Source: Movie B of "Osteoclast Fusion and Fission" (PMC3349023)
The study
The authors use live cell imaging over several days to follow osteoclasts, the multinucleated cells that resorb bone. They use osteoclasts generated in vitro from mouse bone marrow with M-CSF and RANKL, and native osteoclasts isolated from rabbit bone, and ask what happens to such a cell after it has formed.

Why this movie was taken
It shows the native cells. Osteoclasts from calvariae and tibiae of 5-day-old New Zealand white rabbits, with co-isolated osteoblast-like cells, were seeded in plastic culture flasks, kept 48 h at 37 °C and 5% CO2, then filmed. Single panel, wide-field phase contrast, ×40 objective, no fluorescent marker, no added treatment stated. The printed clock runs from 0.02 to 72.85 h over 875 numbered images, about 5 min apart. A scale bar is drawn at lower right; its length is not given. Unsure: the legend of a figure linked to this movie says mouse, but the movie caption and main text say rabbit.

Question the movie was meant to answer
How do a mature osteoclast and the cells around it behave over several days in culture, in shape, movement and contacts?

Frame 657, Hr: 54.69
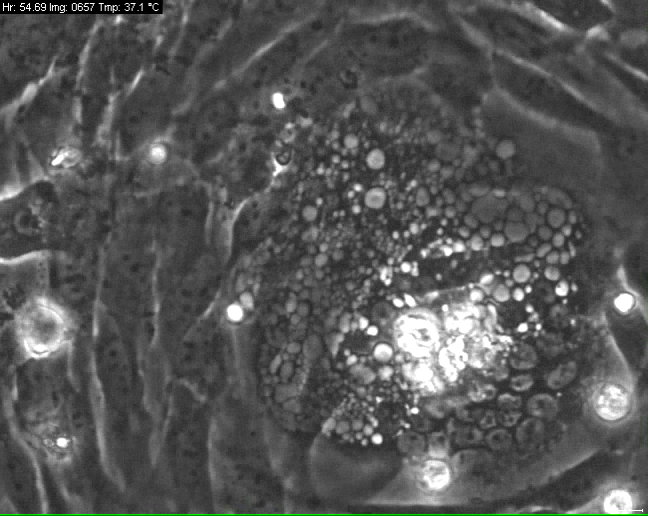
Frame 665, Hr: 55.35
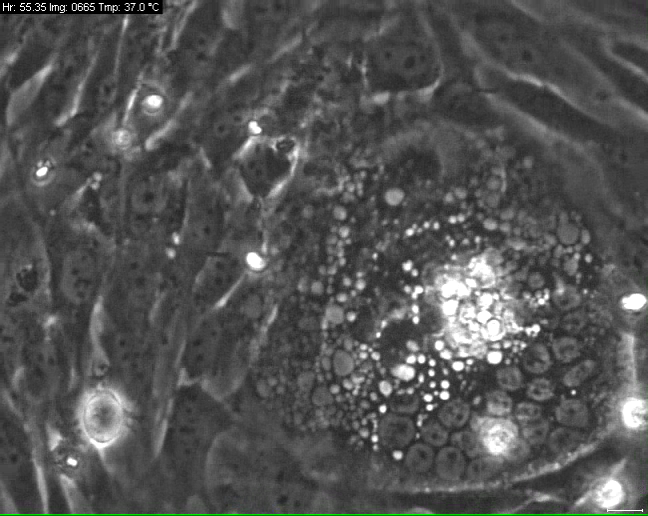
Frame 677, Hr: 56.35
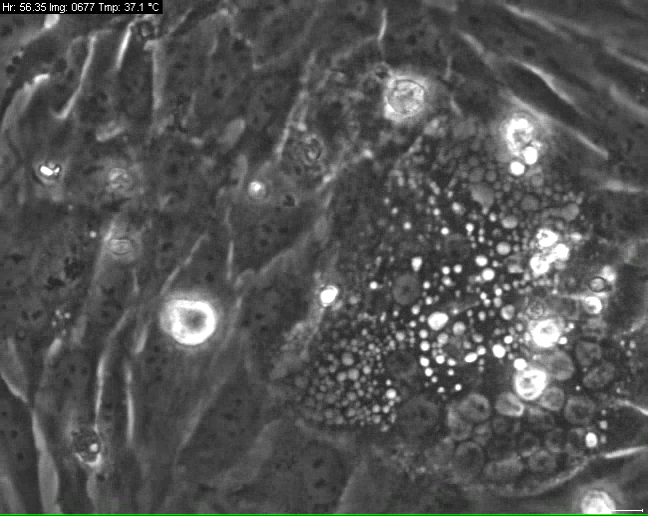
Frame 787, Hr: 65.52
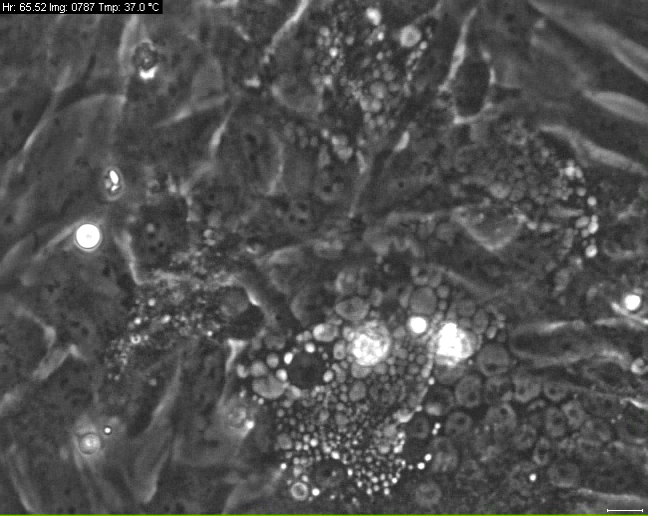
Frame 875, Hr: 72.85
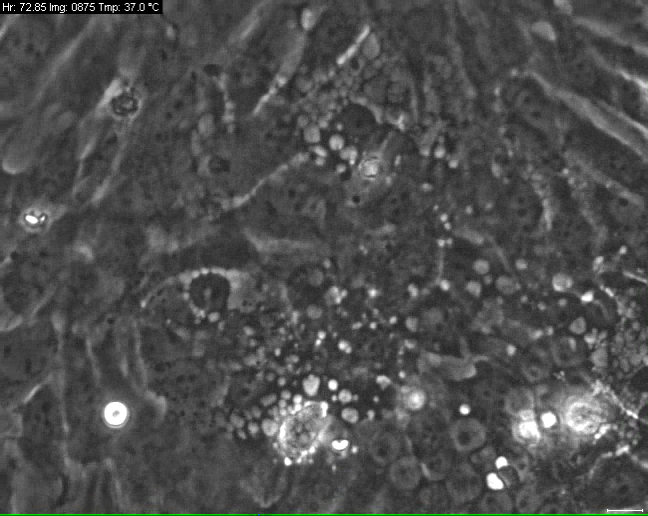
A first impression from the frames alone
Separate vacuolated territories switch on together, then go out of step. Seen: only faint vesicle patches are present at 64.5 h; by 65.52 h an upper patch, a flank patch and the main mass are all vacuolated. The gap between them fills by about 68 h. Near 70.7 h the upper patch is coarse, with large vacuoles around dark nucleus-like bodies, while the main mass is clearing. Inference: one very large osteoclast may have regional domains, or several osteoclasts may respond to a shared cue and recover at different rates. Either would be informative: near-simultaneous onset in separate cells points to an environmental or paracrine trigger, whereas one cell out of phase with itself points to local control. Division of the osteoclast in the unseen interval is a third possibility.

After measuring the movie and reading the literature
Bubble patches in a giant bone-eating cell
In the last eight hours of one movie, three bubble-filled patches look as if they appear together and then clear unevenly, but two were bubble-filled beforehand and only one rose sharply; similar uneven clearing happened earlier inside one clearly outlined giant cell, so separate cells sharing a signal are not needed.

The tests that would settle this question cannot be run: no membrane or cytoplasmic marker shows which patches share a cell. My automated continuity measure also has two failures. It calls clear early cytoplasm foam, and it gives false links to background in 7 of 25 late frames. The conclusion is therefore limited to one field and one late event.

The patches are visible. Their synchronous switching on is not supported. Only 1 of 3, the upper patch, rises more abruptly than its earlier variation: +0.54 of its area from frame 777 to 787, against a previous maximum of 0.31. The flank patch was already vacuolated and only returns after a dip; it does not exceed baseline in any of nine box positions. The main mass, also already vacuolated, increases more gradually to 0.92 by 67.5 h. Focus evidence is mixed but focus alone is insufficient.

The upper patch may be a newcomer. A rounded body at the top edge loses its halo precisely where the vacuoles appear. Its linkage to main is 0 of 10 frames at onset and 8 of 25 later, no better than the false-link control. I cannot assign it to the large osteoclast. Flank and main are different: linked in 49 of 51 frames before the trough and 24 of 25 afterwards, and visibly continuous at 809-821.

The later mismatch is real. Between about 70.2 and 71 h, main and flank lose foam in 9 of 9 box positions each; upper does so in only 4 of 9. The claim that upper vacuoles become coarser was not supported by the size measure.

An earlier, unobscured stage shows that such a mismatch does not need several cells. Two successive foaming cycles in one outlined osteoclast, around 27-28 h and 31-32 h, show one region thinning while another stays packed (by eye). This favours the reader's regional-variation alternative over a shared signal to separate cells, but local control and vacuole transport remain untested. No division was seen at 56-64 h in the frames viewed, though nuclei may be hidden.

Neither mouse movie shows comparable foam in sampled frames, a weak comparison. The paper reports compartments and fission, not vacuole timing (figures). Macrophage macropinosomes are a related reversible vacuole, but shrink within minutes, and vacuole identity here is unknown.

Best reading: one repeatedly foaming osteoclast forms flank and main, clears unevenly, and is watched through moving spindle cells. The upper patch may be another cell.

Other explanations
Probabilities are for the late event and are not exclusive.
1. Upper patch is another vacuolated cell arriving or spreading at the frame edge: about 45% for that patch. For: rounded body loses its halo exactly there; upper-main linkage 0/10 at onset. Against: vesicles lay nearby at 759-771; the body may only lie above.
2. Separately controlled regions in one osteoclast: about 25%. For: uneven clearing in 2 earlier cycles of one outlined cell, flank and main falling while upper and gap do not. Against: movement is not separated from local swelling; in the late event cell identity is unknown.
3. Shared environmental or paracrine trigger acting on separate cells: about 8%. For: upper and main both increase within about 2 h. Against: only 1/3 patches has an abrupt onset; flank shows no increase in 0/9 box positions; one event; no added treatment is stated.
4. Division of the osteoclast under the layer during 56-64 h: about 7%. For: the paper reports fission. Against: flank-main linked 49/51 frames, and no nuclei were seen leaving in the frames viewed; hidden nuclei cannot be excluded.
5. Focus alone: about 5%. Whole-frame sharpness rises at onset, but control sharpness reverses while foam continues upward.

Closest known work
Nearest opened paper: PMC3349023, the source. Same movie; reports separable compartments, some with apoptotic-looking nuclei. Not reported there: timing of vacuole patches or their uneven clearing.
PMC3397214, opened: authors' reply; fission takes hours or less; no vacuoles.
PMC7938889, opened in passages: osteoclast fission and re-fusion in mice; the returned passages contain no vacuole result.
PMC9203271, opened in passages: macrophage macropinosomes form after M-CSF and shrink to about 20% of volume between 5 and 15 min. Same broad lineage and reversible vacuoles; different cell, stimulus and time scale, and macropinosomes are not shown here.
PMC5342458, PMC4329815 and PMC7554939: abstracts seen only, not opened.
What is left as possibly new is a description in one cell of uneven regional clearing; the searches covered open titles and abstracts only.

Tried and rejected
Bright-blob counts were nearly flat and responded to nuclei. Two classifier runs gave no output; a lighter version was used. Vacuole-size measurement did not show coarsening. The island control failed: clear early cytoplasm was called foam in the frames checked, so early asynchrony rests on viewing only. The background linkage control gave 7/25 false links late. I withdrew my first wording that the upper patch becomes reliably joined and that early islands alone prove unsynchronised patches; a check was added for the latter. Nuclei were not tracked between patches because spindle cells hide them.

